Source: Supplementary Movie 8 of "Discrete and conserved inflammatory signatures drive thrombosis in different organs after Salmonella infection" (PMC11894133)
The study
The authors infect mice with an attenuated Salmonella Typhimurium strain (SL3261, ΔaroA), follow blood clot formation in the spleen and liver, and test which host cells and molecules it depends on.

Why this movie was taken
It is the infected liver, to be compared with a separate movie of a non-infected liver. A C57BL/6 mouse was infected intraperitoneally with 5 × 10^5 bacteria, then anaesthetised and its liver imaged live on an inverted confocal microscope. The movie legend says 24 hours after infection, but the main text describes the liver imaging as 7 days after, so the time point is unsure. Antibodies injected into the blood about 30 min before imaging label CD49b (red, used to show platelets, though not exclusive to them), Ly6G (blue, neutrophils) and F4/80 (grey-white, monocytic cells and macrophages). The green background is not explained in the legend. Single field of view, 62 frames, about 7 s apart, for about 7 min by the printed clock. Scale bar 74.3 µm.

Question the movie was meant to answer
How are platelets, neutrophils and F4/80-positive cells distributed and shaped in the liver of an infected mouse, and how do they behave relative to each other over time?

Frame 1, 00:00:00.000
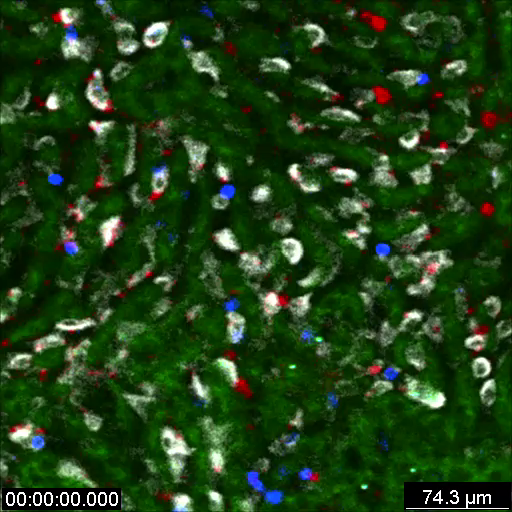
The liver filters portal blood through sinusoids, narrow channels running between plates of hepatocytes. Kupffer cells, the resident macrophages, sit in these channels and capture bacteria such as Salmonella, while platelets and neutrophils pass by or stop on them. The unexplained background is probably hepatocyte autofluorescence, since it forms cords separated by darker, sinusoid-like gaps. The movie tests whether these blood cells stay attached to macrophages or move between them in an infected liver.

F4/80-positive cells already line much of the sinusoidal network. Some are elongated or crescent-shaped along the vessel, as expected of Kupffer cells; others are compact with a dim centre, probably the unstained nucleus and interior of a surface-labelled cell. Recruited monocyte-derived cells may be among them, which F4/80 alone cannot resolve. Small CD49b-positive specks, a few micrometres across, often lie on macrophage edges, consistent with single platelets or small clusters. Bodies about 10 µm wide could be platelet aggregates or NK cells, which also carry CD49b. Neutrophils are fewer and mostly round, several touching macrophages. Ly6G signal overlapping some F4/80 cells could mean uptake, or cells stacked in depth. One frame cannot separate adhesion from passing contact, or show what infection changed.

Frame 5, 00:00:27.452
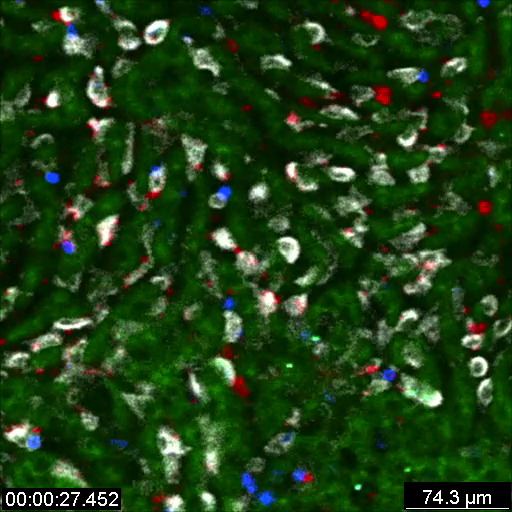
Two kinds of traffic now separate: cells held in the sinusoids, and cells passing through them. The F4/80-positive cells keep their places and outlines over 27 s, as anchored Kupffer cells should, and most neutrophils, including those touching macrophages, also stay put. This favours adhesion over passing contact for those pairs, though half a minute cannot show how stable it is.

One round neutrophil near a macrophage cluster is gone within the first 7 s. Crawling neutrophils typically cover only about a micrometre or two in that time, so this one was probably carried off by flow, although leaving the optical plane is possible. Another neutrophil beside an elongated macrophage is visible for a single frame.

Many small CD49b-positive specks change from frame to frame, consistent with platelets flowing or briefly touching down, so at least some channels are probably still perfused. Others persist on macrophage edges, and one macrophage gains CD49b signal early and keeps it, probably a captured platelet. The larger CD49b-positive bodies stay in place, which does not distinguish aggregates from arrested NK cells.

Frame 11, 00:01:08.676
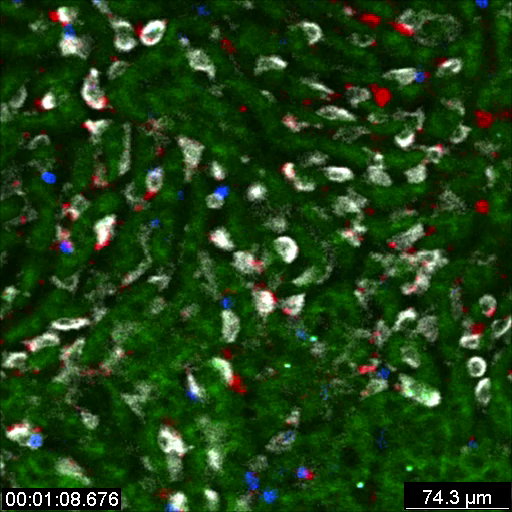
Most macrophage contacts are holding while a few cells rearrange around them. Neutrophils paired with F4/80-positive cells, and a CD49b-positive cap at the opposite end of one neutrophil-bearing macrophage, remain after another 41 s, which strengthens the case for adhesion. Ly6G signal grows at the tip of an elongated macrophage and persists over the last few frames, probably a neutrophil crawling in or entering the optical plane.

One large CD49b-positive body resolves into two, and one half moves about 15-20 µm along the sinusoid to a neighbouring F4/80-positive cell over roughly 30 s. That is far slower than blood flow but fast for crawling, so it fits a patrolling NK cell or a loosened platelet clump rolling along. The other large bodies stay arrested.

Platelet-sized signal turns over on macrophages: a CD49b-positive spot between two macrophages disappears, while another macrophage gains signal at its lower tip late in the interval. Some of this capture is therefore probably reversible.

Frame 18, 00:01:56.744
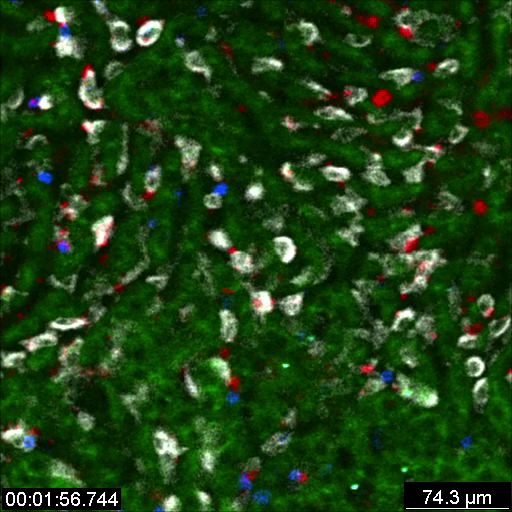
Neutrophils are now sampling some macrophages only briefly while other pairs hold, so attachment here is selective. The neutrophil that reached the tip of an elongated F4/80-positive cell shifts along its side by 1:22 and is gone by 1:36; it probably crawled or was swept away, although leaving the focal plane is possible. That contact lasted well under a minute, whereas several other neutrophil-macrophage pairs persist. In the latest frame, Ly6G signal appears beside the CD49b-positive body on a neighbouring macrophage, and also next to a compact macrophage, overlapping CD49b there. One frame cannot show whether either neutrophil has arrested.

Platelet-sized signal also keeps redistributing. An elongated macrophage gains CD49b at its opposite tip and another gains a patch on its lower side, both lasting through the final three frames, while two central macrophages lose edge signal. This supports reversible platelet capture on anchored macrophages. Most large CD49b-positive bodies stay arrested; the one on the crescent-shaped macrophage becomes more compact, through rounding, partial shedding or a focus change.

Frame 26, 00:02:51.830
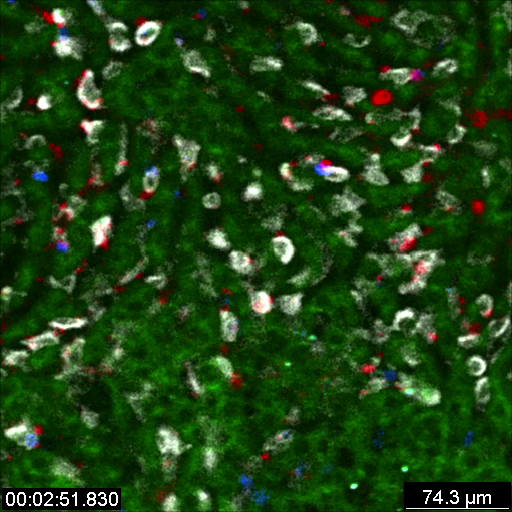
Neutrophils are now moving from macrophage to macrophage, faster than crawling. One that had sat on a small round F4/80-positive cell since the start is released after 1:56, lies about 35 µm away at 2:03, and at 2:10 a neutrophil sits against a crescent-shaped macrophage about 42 µm further on. If it is a single cell, it covered 5-6 µm/s, which fits rolling or slow flow. It stays about 20 s and is gone by 2:37, while the macrophages keep their places. Both contacts left open at 1:56 proved brief, ending within 7 s.

Platelet-sized signal joins some neutrophil contacts. One long-paired neutrophil gains overlapping CD49b from about 2:24 and keeps it, probably through platelet binding, although stacking in depth is possible. Another macrophage receives Ly6G signal, then a CD49b cap; Ly6G fades and returns strongly by 2:51, suggesting repeated visits to one adhesive site. A slender macrophage also gains and retains CD49b at its tip.

The CD49b-positive body that split off and docked on an F4/80-positive cell around 0:54 is gone by 2:24, after about a minute and a half, so larger bodies can also let go. The large, round ones remain arrested.

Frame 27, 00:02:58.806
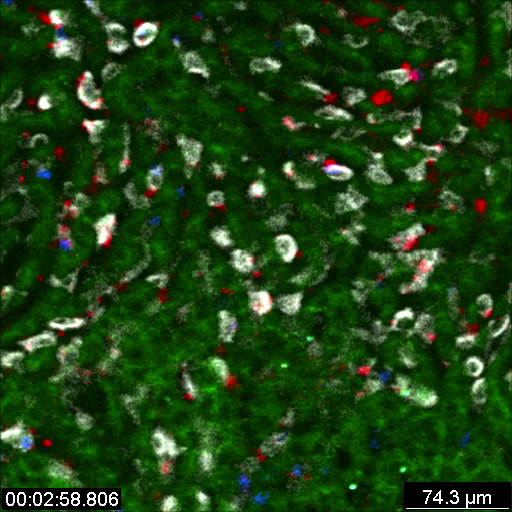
Platelet-sized CD49b signal is changing places on macrophages that themselves hold position. On one elongated F4/80-positive cell, a spot that had touched the end away from its neutrophil at 2:51 is gone, and a spot now sits beside the neutrophil, about 15 µm along the cell. A small platelet cluster may have moved along the macrophage, or one may have left while another attached. Not all capture is this loose: the CD49b cap present since 0:00 on another neutrophil-bearing macrophage is still in place. The slender macrophage's tip signal brightens, a small round macrophage gains a CD49b edge, and specks newly line macrophages arranged along one sinusoid. These gains rest on one frame, so they may be passing platelets.

On the macrophage with repeated Ly6G signal, the strong patch at its end disappears; fainter Ly6G remains over its body and the CD49b cap stays. The neutrophil may have left or slid over the macrophage, or shifted in depth; this does not establish uptake. Other paired neutrophils and most large CD49b-positive bodies remain, while small shared cell displacements look like tissue motion, not migration.

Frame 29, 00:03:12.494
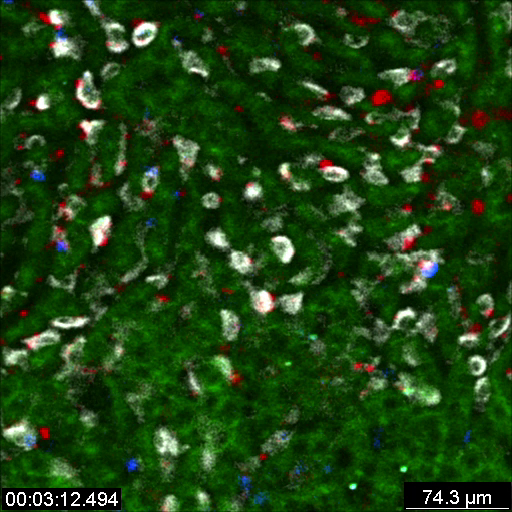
Platelet-sized signal is probably travelling along the sinusoid rather than simply detaching. On the elongated neutrophil-bearing macrophage, the CD49b spot that had moved beside the neutrophil is gone by 3:05, and a similar body lies about 15 µm beyond the neutrophil, where it remains at 3:12. These successive positions favour one cluster moving downstream with stops, although separate clusters remain possible. Most specks lining the other sinusoid vanish by 3:05, so they were probably passing platelets. The slender macrophage also loses its tip signal.

Neutrophil traffic continues. At 3:12, a bright, round neutrophil appears on a macrophage that already carried CD49b signal; prior platelet capture may aid its arrest, but one frame cannot show stable adhesion. Another neutrophil appears away from any obvious F4/80-positive partner. On the repeatedly visited macrophage, the residual Ly6G disappears between 3:05 and 3:12 while its CD49b cap persists. This further weakens uptake and favours departure or a depth shift. Macrophages and most large CD49b-positive bodies remain anchored.

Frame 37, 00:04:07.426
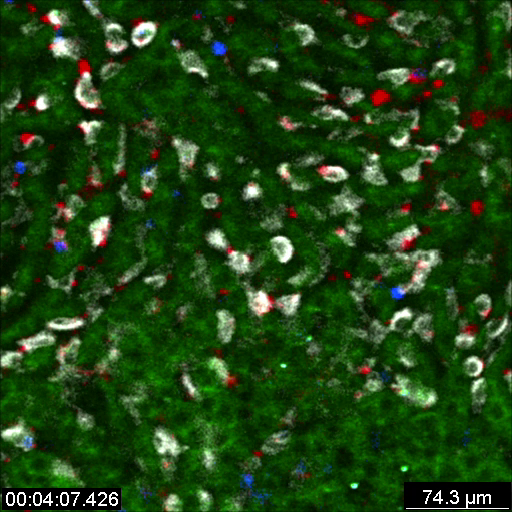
Platelet capture and neutrophil arrest are partly uncoupled here. The bright neutrophil on the CD49b-bearing macrophage is gone within 7 s, while the CD49b signal stays along that macrophage, so existing platelets were not enough to hold it. A neutrophil at the same macrophage's lower tip in the last frame is probably a separate visit. Conversely, another neutrophil stops by 3:40 and holds for at least 27 s without touching an obvious F4/80-positive cell, so it may be gripping sinusoidal endothelium or a macrophage outside the optical plane. A neutrophil that had barely moved since 0:00 now travels about 14 µm between 3:19 and 4:07, roughly 17 µm/min and mostly late, consistent with a long-arrested cell starting to crawl.

Anchored macrophages also gain larger CD49b-positive bodies. By 3:26 one sits at the upper tip of a crescent-shaped macrophage, and another slides onto a small ring-shaped one and settles by 3:40; both remain at 4:07. Their abrupt arrival and retention suggest capture from flow of platelet clumps, or of NK cells. Elsewhere, a body beside a neutrophil-bearing macrophage disappears by 3:19 while the neutrophil stays. Contacts therefore form and break independently, while the macrophage scaffold stays fixed.

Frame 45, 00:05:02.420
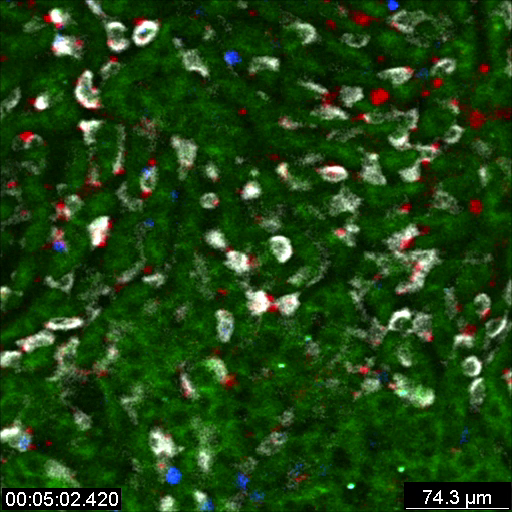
Arrest in the infected sinusoids is breaking and re-forming while the macrophages hold their places. The large CD49b-positive body on the crescent-shaped macrophage shifts on its tip by 4:34 and is gone by 4:41, so capture lasted about a minute. A similar body then lies roughly 15-20 µm away, beside another macrophage, but fades by 4:55. Probably a platelet clump or NK cell let go and moved on.

One neutrophil enters the field stretched out at 4:34, rounds up beside a CD49b-flecked macrophage by 4:41 and holds for at least 20 s, as expected of arrest from flow. The one that stopped at 3:40 slides about 12 µm within the minute, mostly late; this pace fits crawling, probably on endothelium. The one that had started to crawl jumps about 16 µm by 4:28 and is out of view by 4:34, so a stop of over three minutes ended in release, although it was near the edge of the imaged area. A fourth leaves a macrophage tip by 4:14. Ly6G reappears there at 4:48, stays for two frames and is gone by 5:02, suggesting a favoured but weak docking site.

Several long-lasting neutrophil-macrophage pairs persist. Their Ly6G has faded steadily while new arrivals are bright, which suggests label bleaching or slow depth drift rather than loss of cells.

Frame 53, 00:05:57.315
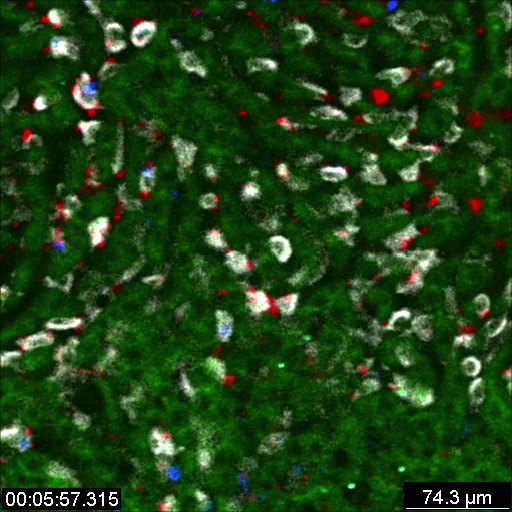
Neutrophils are still letting go in some sinusoids and stopping in others. The bright one sliding without a macrophage partner has left by 5:09, so its late movement may have been a loosening grip rather than crawling. Three neutrophils lie free of macrophages at 5:09 and are gone from those places by 5:16, consistent with cells carried by flow. One of them may be the cell that touches the end of a curved macrophage, about 23 µm away, at 5:16-5:23. That contact, and another seen only at 5:23, have ended by 5:29.

Newer contacts last longer. By 5:36 a neutrophil lodges in the hollow of a crescent-shaped macrophage and stays at least 20 s. CD49b signal already marked that macrophage's lower end and then extends along its outer edge, probably as platelets join. The elongated macrophage visited repeatedly before 3:12 gains Ly6G again by 5:29 and keeps it. From 5:16, Ly6G also overlies the body of another F4/80-positive cell and stays; a neutrophil lying across it in depth, or uptake, could explain this. The neutrophil that rounded up at 4:41 still holds.

One compact CD49b-positive body has gone, but several large ones remain, and the macrophages stay anchored throughout.

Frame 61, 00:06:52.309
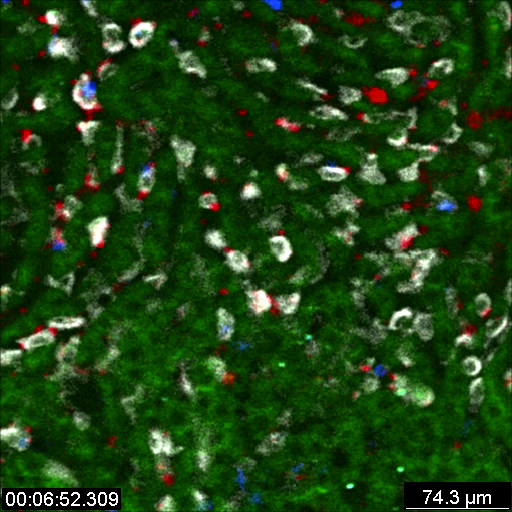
Sinusoidal arrest is still turning over, with even long neutrophil stops proving reversible. The neutrophil that rounded up at 4:41 fades slowly but keeps its place until 6:17, is clearly shrunken at 6:24, a remnant at 6:31 and gone by 6:38, so it probably detached after about a minute and three quarters, although sliding out of the focal plane is possible. A compact CD49b-positive body lies near its vacated place at 6:52; one frame cannot show whether it has attached.

New stops continue. A neutrophil settles on an F4/80-positive cell by 6:31, flattened along it, and stays at least 20 s. One beside an elongated macrophage at 6:04 is gone by 6:11. Between CD49b-flecked macrophages, Ly6G strengthens from 6:38 at a site that has carried a neutrophil-sized signal since 0:00, fainter from about 3:05; this is probably the same resident coming back into the focal plane, not a new arrival. The neutrophil in the crescent-shaped macrophage's hollow remains, now for over a minute, although CD49b thins along that macrophage's outer edge, so continued platelet coverage there seems unnecessary for holding it.

Macrophages remain anchored, and several large CD49b-positive bodies persist, with one elongating slightly in place.

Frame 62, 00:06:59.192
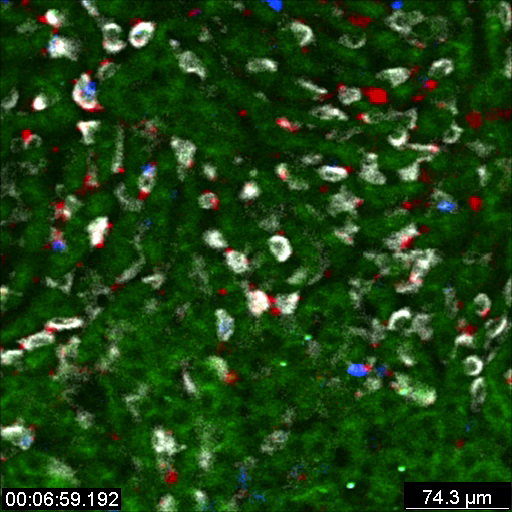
A newly arrived neutrophil joins the dimmer resident between CD49b-flecked macrophages, showing that neutrophils can gather at one sinusoidal site. It appears within 7 s, bright and slightly elongated, about 17 µm from the first. A CD49b-positive body between them has held that place since 0:00. Such a sudden arrival fits delivery by flow. The long-captured platelets could have helped catch it, if this body is platelets, or the resident neutrophil may be narrowing the channel; a single frame cannot show that it has arrested, and the CD49b-marked macrophage earlier failed to hold its visitor.

Platelet-sized signal is still turning over. The CD49b bridge between the crescent-shaped macrophage, which holds a neutrophil in its hollow, and the macrophage below it is gone, while the neutrophil stays, again separating neutrophil retention from the full platelet cover. The compact CD49b-positive body where the 4:41 neutrophil had been is still there, so it has probably attached. Specks appear on a few other macrophages, possibly in passing.

The macrophages and most large CD49b-positive bodies hold their places. Over these seven minutes a fixed macrophage scaffold has carried many brief platelet and neutrophil contacts alongside a set that lasts for minutes.

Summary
The infected liver holds a fixed network of F4/80-positive macrophages in its sinusoids, and platelets and neutrophils attach to it and let go while traffic continues. The macrophages keep their places and outlines from 0:00 to 6:59. At least three neutrophil-macrophage pairs last throughout, and a further neutrophil stays between CD49b-flecked macrophages all seven minutes, nearly invisible from about 5:09 to 6:24. Resident neutrophils lose Ly6G signal while new arrivals are bright, so dimming probably reflects bleaching or depth drift rather than departure. Other long stops end: one neutrophil leaves its small round macrophage after 1:56, one resident crawls about 14 µm and is out of view by 4:34, and one that stops at 4:41 is gone by 6:38. Many visits last under a minute.

CD49b-positive specks, probably platelets, turn over on macrophage edges, but other signal is stable: about 56% of the CD49b-positive area is still marked four minutes later. One macrophage keeps a CD49b cap from 0:00 to 6:59 and another keeps a patch gained around 1:43. Larger bodies dock and leave after 60-90 s (0:54-2:17, 3:26-4:34), or stay, as one does from 3:40; several round ones never move. At 6:59 a bright neutrophil joins the dim resident.

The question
Mostly answered for distribution and shape. Compared with the paper's non-infected liver movie, F4/80-positive cells are more numerous (about 100 against 44 objects per field) and shorter (median length about 15 against 22 µm), compact rather than branched. Monocyte recruitment, Kupffer-cell rounding, or both could explain this. Neutrophils are more frequent (up to 15 per frame against mostly 1-3), and CD49b covers more area (1.4 against 0.6%), with 47 against 19% of it on or beside F4/80-positive cells; more F4/80 coverage accounts for part of that. These are one field each, and display settings may differ.

Behaviour is clear for anchored macrophages, lasting pairs, and neutrophils coming and going (1:56-2:51, 4:34-6:59), but 7 s gaps and one optical plane blur flow, crawling and depth change. CD49b persistence is similar without infection (47% at four minutes), so retention alone is not an infection effect here. In other work, uninfected Kupffer cells hold platelets in brief touch-and-go contacts that become sustained after bacteria are captured [PMC8976409]. No fibrin label shows clotting and I saw no growing clot. In this infection model, liver thrombi lie mainly in the portal vein and are not detected until day 7, by when monocytes have been recruited [PMC6848062]; the compact cells would fit that, but the time point stays unresolved.

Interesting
First, platelet and neutrophil capture look partly independent. A CD49b-bearing macrophage loses its neutrophil within 7 s after 3:12, while the small round macrophage gains lasting CD49b from about 3:00, after its neutrophil left. Separate adhesion receptors could explain this. Confidence is moderate, from few cells. Test by blocking platelet GPIb or neutrophil integrins, or depleting platelets, and measuring dwell times.

Second, several round CD49b-positive bodies about 10-13 µm wide stay arrested for seven minutes, some without an obvious macrophage partner. They may be NK cells, which would inflate platelet-aggregate counts. Confidence is moderate. Test by co-staining CD41, NK1.1 and a nuclear dye.

Third, Ly6G overlies the body of one F4/80-positive cell at 0:00, again around 2:03-3:05, and continuously from 5:16 to the end. A neutrophil crossing above or below it is likely; uptake of neutrophil material is possible. Confidence is low. Test with z-stacks and a lysosomal dye.

